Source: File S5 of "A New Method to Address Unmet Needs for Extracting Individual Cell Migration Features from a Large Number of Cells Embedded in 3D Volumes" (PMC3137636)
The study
The authors develop software that automatically detects and follows many unlabelled cancer cells in transparent 3D collagen gels, using stacks of phase-contrast images (10x objective), to measure cell migration for drug screening.

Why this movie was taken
It is a small crop cut from a large recording and re-centred at each time point on the position given by the tracker for one cell ("cell 5"), so its morphology can be inspected. The cell's own displacement therefore appears as movement of the surroundings. No fluorescent marker: grey level is phase-contrast intensity, averaged over 5 Z-slices. The crop is 100 x 100 pixels (axes in pixels; 0.78 µm each, about 78 µm across; slices 8 µm apart). The title prints t, apparently the volume number (514 to 718), and z, the tracked depth in slices. Volumes were taken every 4 min, so about 13.6 h. The line (the paper's named line is human U373 glioblastoma) and gel composition are not stated for this movie.

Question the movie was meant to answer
What do the shape and behaviour of the tracked cell look like over time, and does the tracker stay on it?

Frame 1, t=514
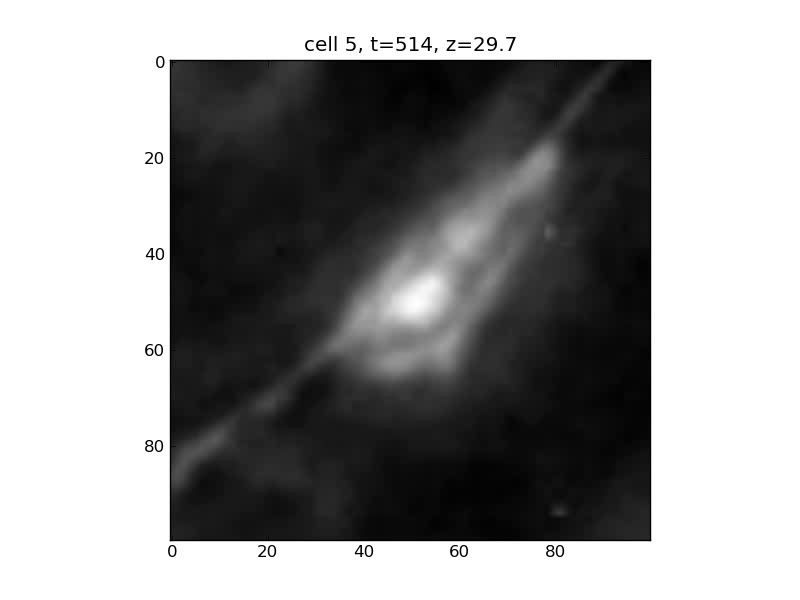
A single cancer cell is embedded in a transparent gel, presumably collagen as in the rest of the study. To migrate, such a cell usually extends actin-rich protrusions, grips fibres through integrins, and uses actomyosin contraction to pull its body and nucleus forward and release the rear. The nucleus is stiff, so in dense matrix it often limits the pace, and movement tends to come in bursts. The movie asks what this cell's shape does over about 13.6 h, and whether the tracker stays on it.

The cell is now elongated and bipolar, the form typical of mesenchymal migration. Its spindle-shaped body, roughly 50 µm long, tapers into thin processes that leave the crop at both ends, so the whole cell probably spans at least 100 µm. The two processes lie nearly in line, suggesting tension along one axis, perhaps guided by aligned fibres, though no fibres are resolved. The compact bright spot mid-body is probably the thick, refractile region around the nucleus; unlabelled contrast cannot confirm this. The tracker sits on it. A broader, angular flank on one side could be a lamella or, since several slices are averaged, an overlapping neighbour. One frame cannot show which end leads, or whether the cell is moving.

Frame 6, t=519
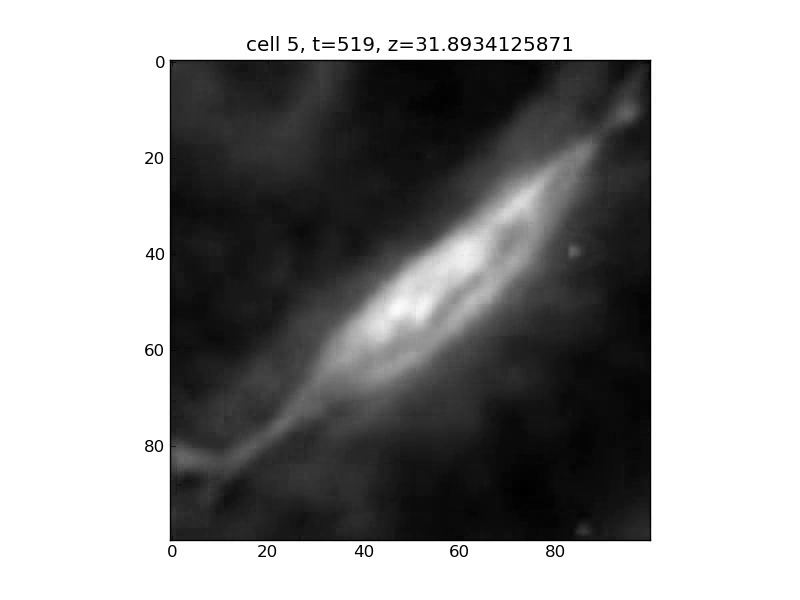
Over these 20 min the cell pulls into a slimmer, longer spindle, its body growing from about 50 to nearly 60 µm. The angular flank rounds off and draws in until its edge runs smoothly into both tapers, so it was more likely part of this cell than a neighbour. Probably a side attachment let go and actomyosin tension realigned the cortex along the main axis.

The ends are active too: a swelling appears on one process and shifts outward, perhaps carrying cytoplasm or membrane, while the opposite process forks, as if actin were testing two paths.

The bright mid-body spot spreads into a streak, so it is a weaker nuclear marker than I suggested; the tracked depth rose about two slices, which may also change what the average shows. Relative to two small particles, probably held in the gel, the tracked centre moved about 5 µm, mainly sideways. This is reshaping rather than clear travel along the axis, and the tracker remains on the cell.

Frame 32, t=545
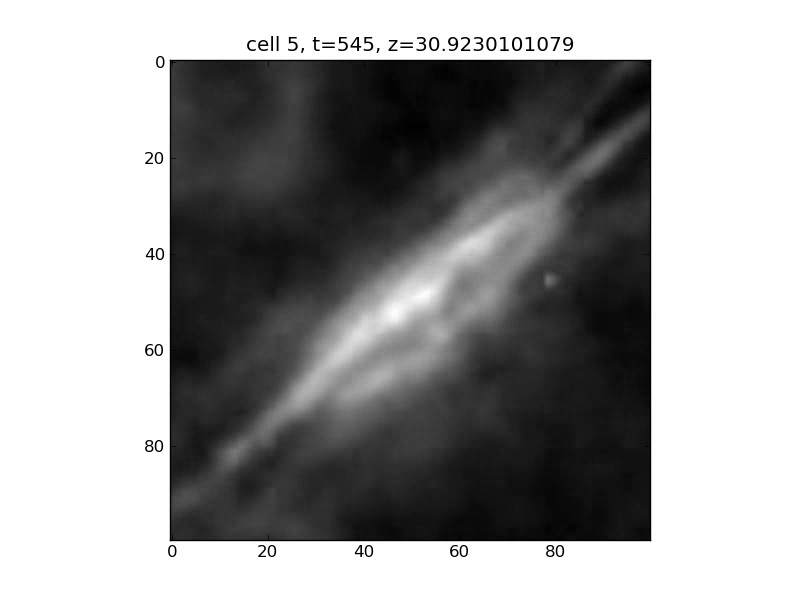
The cell shuttles along its own axis over these 104 min and ends without clear headway. Measured against the gel particles, the body slides toward its forked process in the first 16-32 min: the far end follows by about 5-8 µm, the front reaches some 15 µm farther, and the tracked centre moves about 12 µm. It holds there until about t=531, then slips back roughly 6 µm at both ends within 8 min, at unchanged tracked depth. A slide that is held and then lost would fit a new grip at one end giving way to pull from the other; adhesions and forces are not visible. A last 11 µm step of the tracked centre, in the final 8 min, moves the body ends very little and is mainly the tracker.

A side protrusion appears just before the slip, on the flank opposite the earlier angular one. It is a knob, at first joined to the cell by a short stalk, and it flickers there for about an hour before it is lost. It may be an actin protrusion testing the gel that never anchors.

The fork resolves to the branch in line with the body. The far end blunts, and a fainter strand appears beside its process.

The bright interior separates into two lobes lying end to end, then merges again, so it still cannot identify the nucleus. The tracker stays on this outline.

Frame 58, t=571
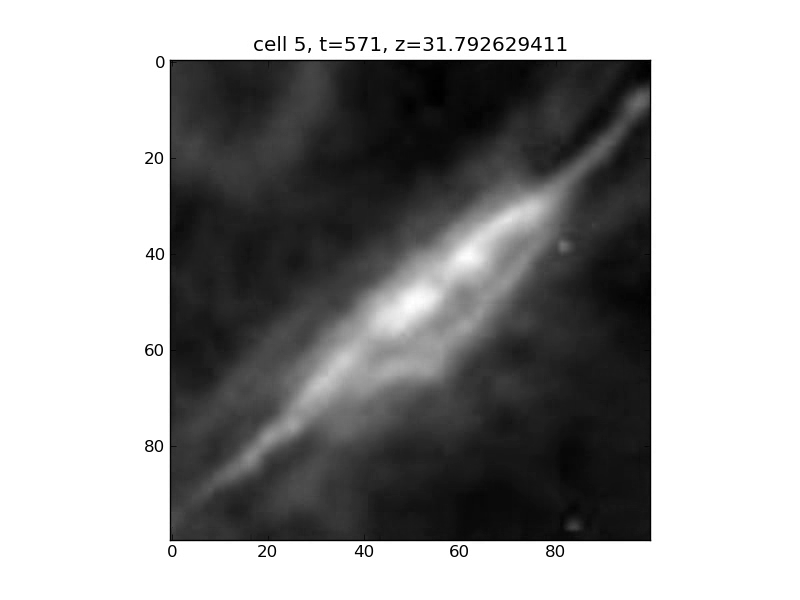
The cell stays anchored at both ends for these 104 min while its flank throws out short, knob-tipped protrusions that do not last. Its tracked centre jumps about 8 µm in the first 16 min, but both body ends stay within about 2 µm against the gel particle, so the tracker moved within the cell.

One knob stands out from the flank early and is gone 4 min later at the same tracked depth. Another spur grows from a smooth edge within 4 min, again at unchanged depth, and a compact knob near t=568 leaves the flank angular as it disappears. Because some come and go without any change of depth, they are probably real protrusions, either actin spikes that fail to anchor or small blebs; the contrast cannot separate these. The angular flank is therefore likely to be the base of such a protrusion, and tension between it and the body could draw the edge straight.

In the last 16 min the blunted end draws back roughly 4-5 µm and sharpens into its process. The fainter strand beside that process, distinct for most of the interval, almost disappears, which would fit withdrawal of a weakly anchored branch, though it may have left the averaged depth.

Swellings come and go on both processes, so cytoplasm probably still moves through them.

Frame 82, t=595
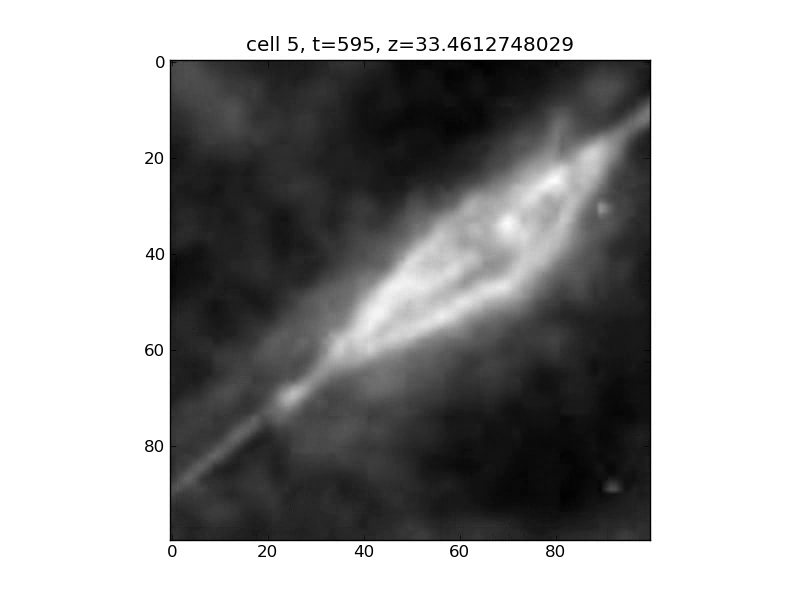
The cell holds its place and both processes while the angular flank repeatedly sends out and loses a side spur. At about t=584 a spur roughly 10 µm long projects from the corner of the flank; it thins and is gone within 8 min, and the edge then relaxes into a smooth curve, all at unchanged tracked depth. Near t=592 a spur of similar length and tipped with a knob stands at nearly the same site and is lost in 4 min, again without a depth change. Short actin protrusions that fail to anchor would fit, with cortical tension smoothing the edge behind them. Focus may still contribute, since the flank looks most detached at the shallower tracked depths.

Against the gel particles, neither body end makes lasting progress up to t=593. In the final 8 min the formerly blunted end seems to extend about 4 µm, with a short spur beside it, and the opposite end narrows to a thin neck behind a bead on its process. The tracked depth rises about 3 slices (24 µm) at the same time and the whole outline becomes sharper and wider, so this may be another level of the cell, or overlapping structures at different depths, and not movement.

The tracker remains on the outline but now sits off-centre, toward the beaded end.

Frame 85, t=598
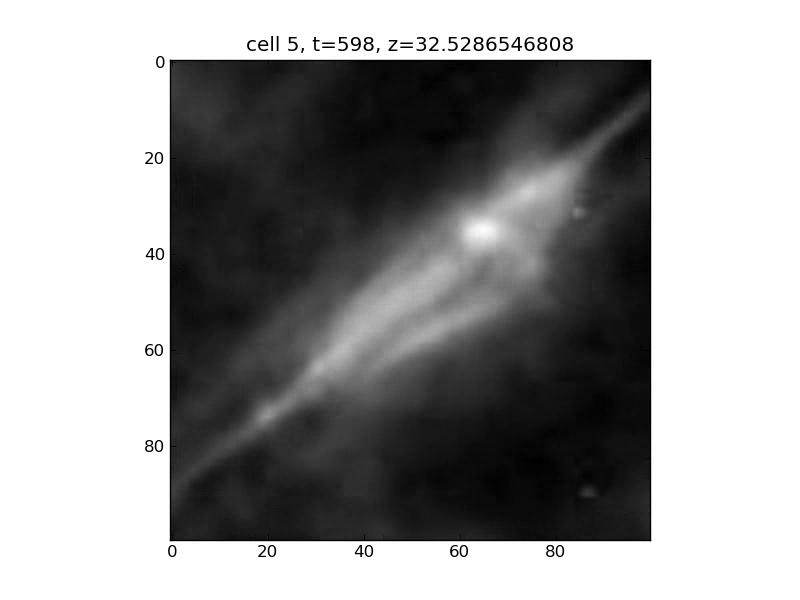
The cell holds its long axis over these 12 min while its body narrows and its flank is reshaped. Against the gel particles, the bead on the process beyond the tracker stays nearly fixed. The opposite end, which had seemed to be advancing, draws back about 3-4 µm, and its side spur is lost from view. This fits weak protrusions withdrawing between firmly held processes, but the tracked depth also falls by about one slice (8 µm), so focus may explain part of the change.

In the last 4 min, the tracked depth is unchanged, yet the rounded flank becomes a sharp corner with an inward-curving edge above it. Cortical tension drawn taut around a local attachment could do this, so depth alone probably does not explain the angular shape.

A compact bright spot shows at the start, disperses, then returns at almost the same place in the gel. It may be a transient thick or rounded region, but not a reliable nuclear marker. The rest of the cell's dimming may only reflect contrast scaling. The tracker remains on the cell, closer to its middle.

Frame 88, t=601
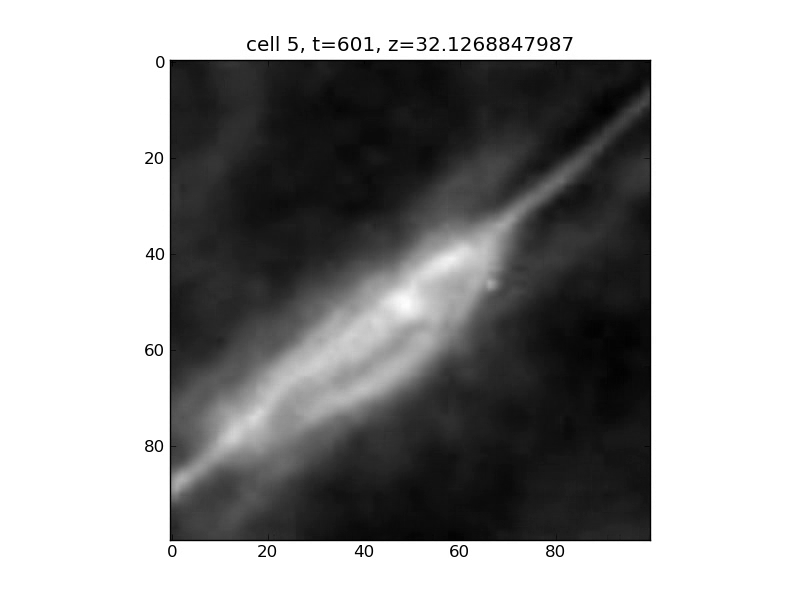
The cell stays in place for these 12 min while its side attachment gives way. Against the nearby gel particle, the bright spot, both body ends and the bead on the process all hold position to within about 2 µm, so both long processes probably remain anchored and balanced. The sharp flank corner first extends into a small hooked spur with an inward-curved edge beside it. Within the next 4 min the spur shrinks to a faint stub and the edge relaxes, and by the end the flank is a smooth bow. This would fit a short-lived actin protrusion losing its grip and the cortex rounding up behind it. The tracked depth varies, but it starts and ends within half a slice, so focus alone is a weaker explanation.

The bright spot, which I called transient, persists here at one place in the gel. It may be a thick or granule-rich region; it is still not an identified nucleus. The tracker moves about 18 µm along the cell, mostly in the last 4 min, and settles on this spot: a jump within the cell that would be scored as false migration.

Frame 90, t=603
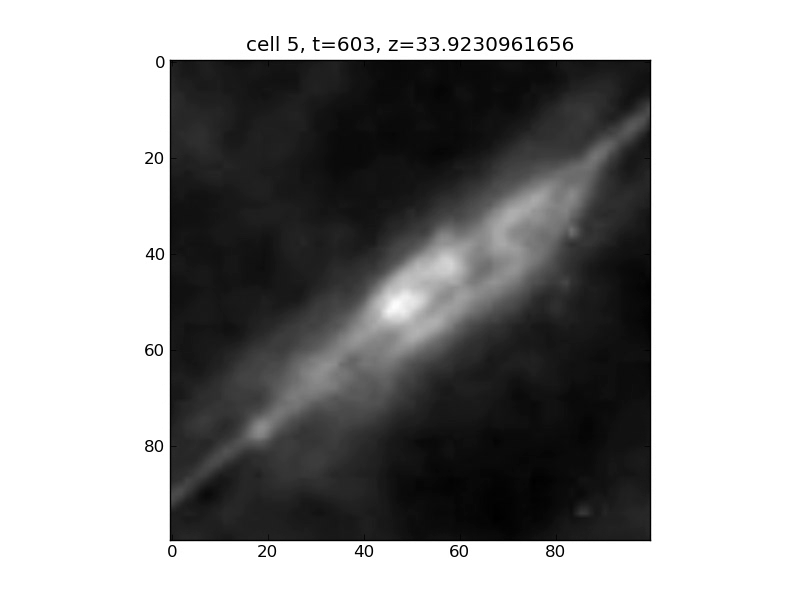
The cell stays anchored while its thick, refractile interior is rearranged. Over these 8 min the bead on one process and the far body end hold position against the gel particle to within about 2-3 µm, so neither end shows clear travel.

In the first 4 min, at unchanged tracked depth, a second bright lump emerges about 13 µm along the cell from the existing bright spot. By the end the new lump dominates and the old spot has faded. This could reflect cytoplasm or organelles redistributing, or the cell thickening locally; nuclear movement cannot be inferred. The later fading and the dim, narrow body end near the bead are less certain because the tracked depth then rises 1.8 slices (about 14 µm).

The smooth flank develops a blunt, faint corner toward the beaded process, perhaps a new side protrusion. The tracker jumps about 16 µm toward that process, largely reversing its previous jump; the spot I called persistent was only a temporary landmark, again creating false migration.

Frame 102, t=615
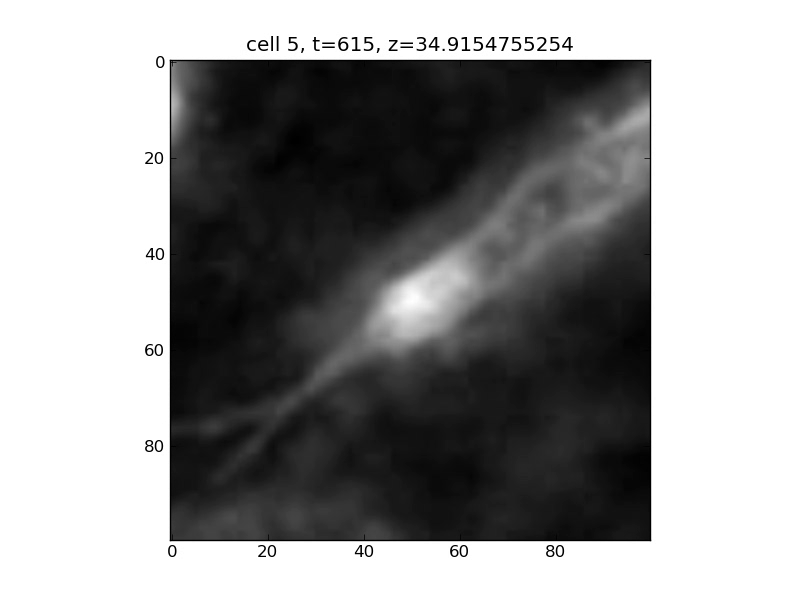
The cell now makes its largest move so far, shifting toward the beaded process. Over the first 32 min, with the tracked depth mostly steady, both ends of the body advance about 14 µm against the gel particle, and the bright spot moves a similar distance the same way. The bead holds its place until the body thickens into that stretch of process. Contraction probably released the far end and drove cytoplasm along a process already anchored ahead. This corrects my earlier reading of the beaded end as a trailing rear. A small side projection appears briefly beside the bright spot, then is lost.

The outline also becomes two-lobed. A second, dimmer swelling grows ahead of the bright spot, and by 40 min it is a broad, bright lump at the front, while the rest of the body trails behind it as a paler spindle. Cytoplasm, perhaps with the nucleus, may have been moved forward; a cell dividing along its axis or a second cell lying in the same outline would look similar, and nothing here marks nuclei or boundaries.

In the last 4 min the tracker jumps about 20 µm onto this leading lump, which overstates travel and pushes the rear of the body out of view. The recentred crop reveals a forked tip ahead, perhaps probing two paths, but the fork may have formed earlier outside the crop or be exposed by the 1.5-slice depth rise.

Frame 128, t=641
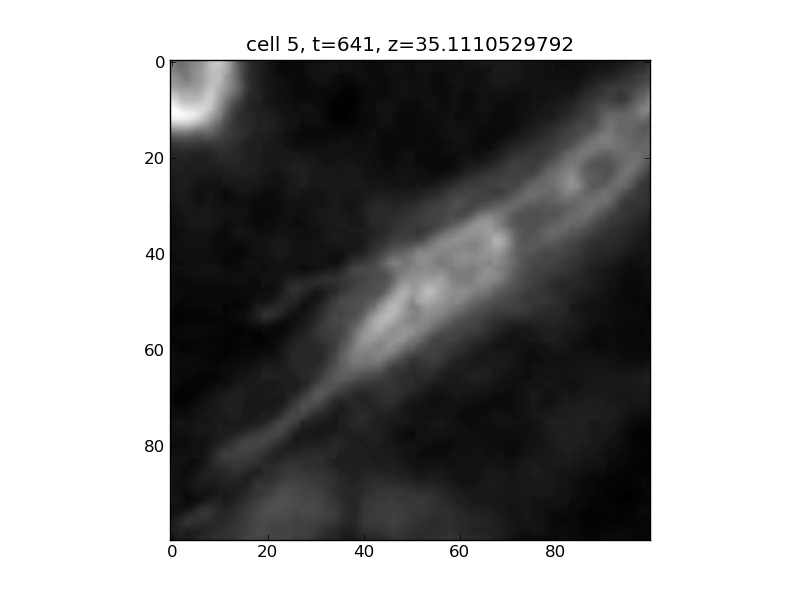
The body followed so far draws apart into two lobes: a bright leading one, now under the tracker, and a paler, ring-textured one behind. A dim waist separates them for most of these 104 min, at tracked depths more than two slices apart, so focus alone does not make it. The rear lobe is the earlier body itself, since its outline and a small spur on its edge carry straight across the tracker's jump. Either one cell is spreading its cytoplasm into two masses, perhaps while dividing, or two cells had shared one outline from the start. No rounding is seen, but elongated cells in 3D collagen can divide along their long axis without rounding fully [PMC4872764].

The leading lobe keeps its process forked. Both branches show at very different depths, so the fork is real, and not just exposed by focus as I allowed. The in-line branch lengthens from about 17 µm to nearly 30 µm, as if actin growth and adhesion favoured it; the other is lost only in the last 16 min, when a depth rise of 1.6 slices makes true withdrawal uncertain.

On its flank a bright knob about 6 µm wide appears late, then a small fan, then a thin strand about 20 µm long. A bleb giving way to an actin-driven protrusion is possible. A rounded object nearby, probably another cell, comes further into view. With no fixed gel particle in view, net travel cannot be measured.

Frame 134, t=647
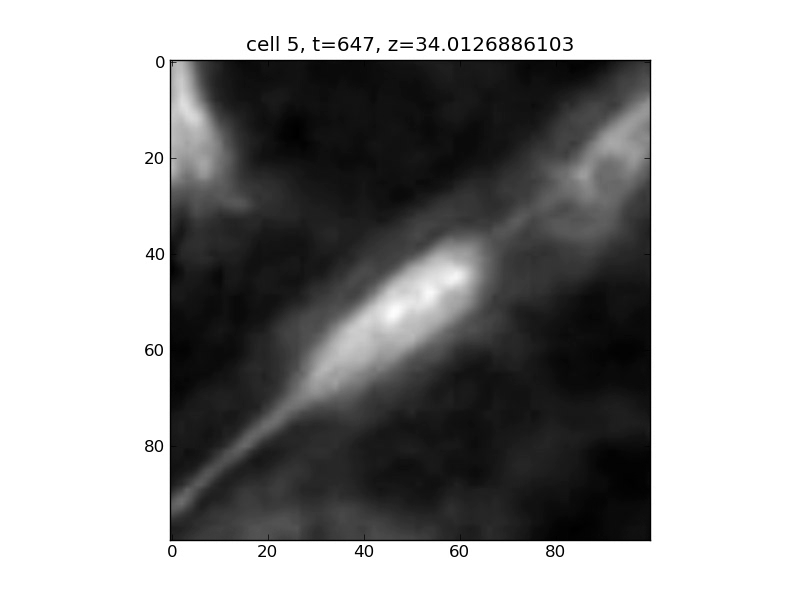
The two lobes now come apart into two bodies, and the tracked one gathers into a compact spindle behind one straight leading process. The dim waist deepens over these 24 min until the rear of the tracked body ends bluntly, with a gap of roughly 10 µm to the paler body behind it, and only a thin strand bridges the gap. That paler body is the rear part of the outline followed earlier, so it was not a bystander. The strand could be the last bridge between daughters, a stretched tail, or a process of either of two cells that had overlapped. With nothing fixed in view, I cannot say whether the front body advances or the rear one draws back.

The tracked body also abandons its side protrusion. The strand, tipped by a small thickened end after 4 min, vanishes in the next 4 min at unchanged tracked depth, leaving a low shoulder and brighter adjoining cytoplasm; after another 4 min the flank is nearly smooth. It probably lost its grip and contraction pulled it in, which strengthens the view that it belonged to this body.

The rounded neighbour sends out a tapering protrusion that sharpens in the last 4 min at constant depth, suggesting a live, polarising cell. No contact is visible. The tracker stays on the front body.

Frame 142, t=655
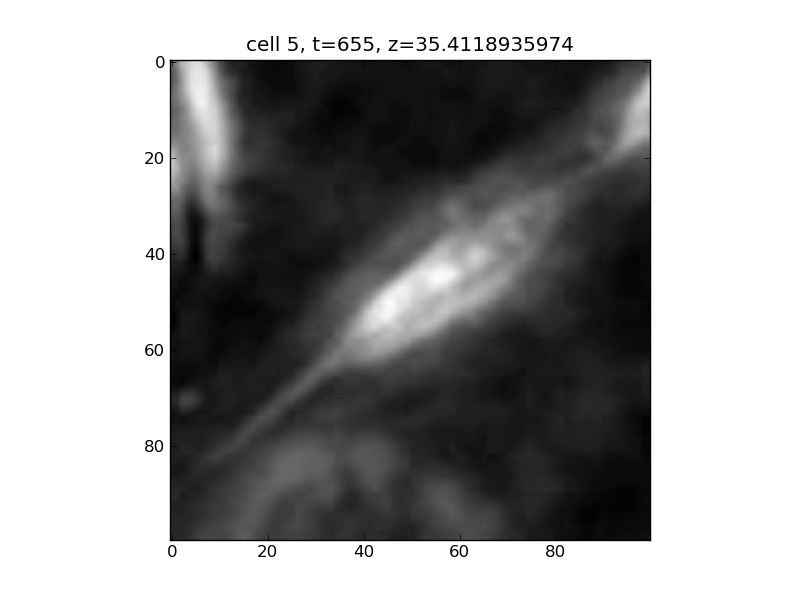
The tracked body keeps its compact spindle and straight leading process over these 32 min, with no clear net travel. The taper at its front and the bright interior change little until the last 4 min. Then nearly everything in the crop shifts together by about 6 µm at unchanged tracked depth, so that step is mainly the tracker moving toward the leading process.

The rear looks blunt near slice 34 and extends into a fainter, granular taper near slice 35, so it probably slopes through the gel and some of its apparent retraction was focus. A clear strand still links it to the body behind, which sharpens from a ring-textured form into an aligned spindle whose near end draws away by several micrometres. The two now look like separate, polarised cells on one line, the rear one having come out of the outline followed in the first hours. The tracker has therefore kept only one of two possible heirs to that outline. Whether the strand is a tail, a bridge left by division or contact between cells is unresolved.

The other neighbour loses its side-pointing tip early and shows slender parallel processes at the end, consistent with selective protrusion, although recentring exposes the second process.

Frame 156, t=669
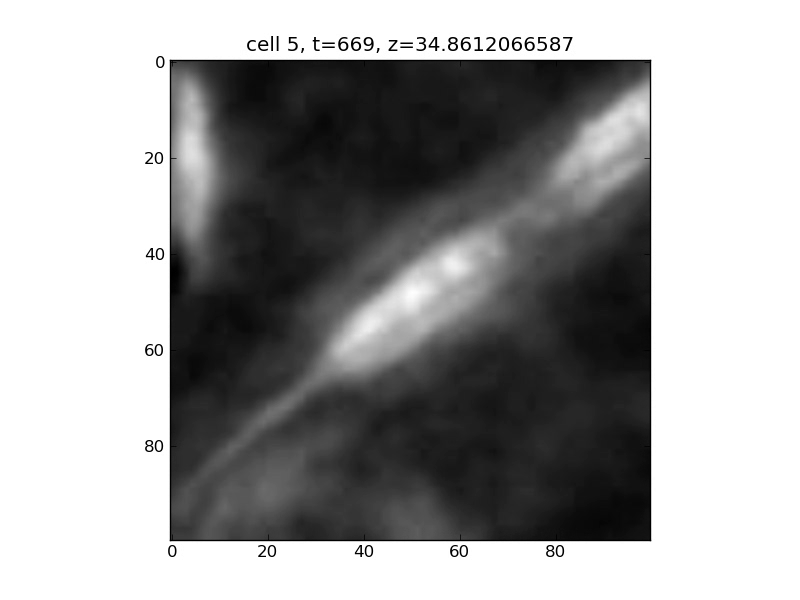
The tracked cell stays parked over these 56 min while the body behind it, which had drawn away, comes back along the same line. In the first 36 min only a thin strand, at least 20 µm long, joins the tracked body's rear to this follower. Within the next 12 min the follower's bright body fills most of the strand, leaving a gap of roughly 8-10 µm. The tracked body barely moves relative to the cell on the other side, so the follower does most of the closing. It stays close when the tracked depth rises again, which argues against focus alone.

The strand may therefore be the follower's own leading process, with contraction hauling its body along it, and not the tracked cell's tail. A strand kept since the two bodies separated would give it a ready path; the two may also share an aligned track in the gel, but neither fibres nor membrane contact is resolved.

The tracked cell keeps its straight front process, and small knobs flicker on the flank near its rear. Its broad, granular rear becomes compact as the depth falls by 0.8 slice, consistent with a sloping body. The tracker stays on the front body, despite the similar spindle now close behind.

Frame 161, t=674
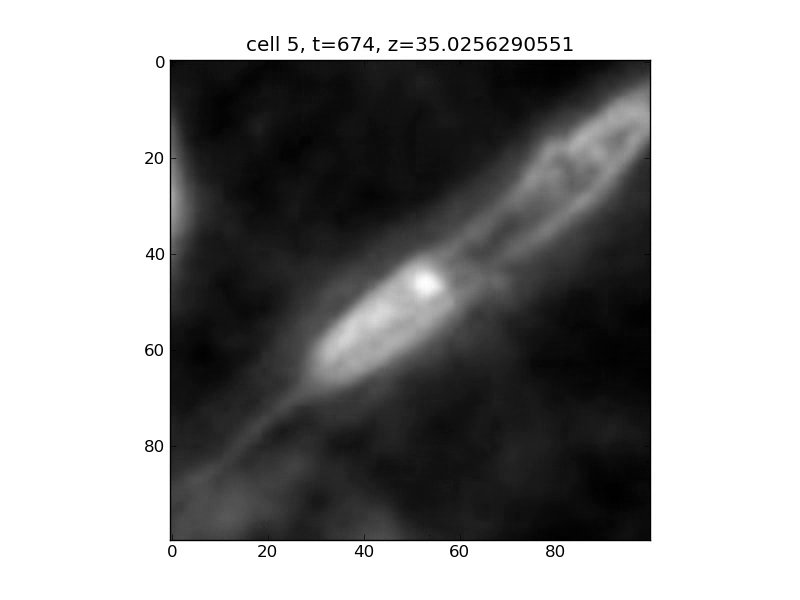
The tracked cell draws its rear in and rounds up into a shorter body, while its front end shows no clear advance. The bright body is about 36 µm long for the first 8 min, then its rear dims and blunts at constant tracked depth, and it ends near 27 µm. Contraction probably pulled cytoplasm away from the rear, though thinning of that end would look similar.

A compact bright lump forms at the shortened rear. It appears as depth drops one slice but persists when depth returns, so focus alone does not explain it; locally thick cytoplasm or a bleb is possible.

The follower's tapering outline now reaches this rear as two fine edges around a darker interior. Retraction triggered by touch is a guess, since membrane contact is unresolved. The front process fades and returns mainly with depth, so it probably remains.

In the last 4 min both cells and the side neighbour shift together by roughly 5 µm: the tracker slid rearward, close to the lump, and stays on the cell.

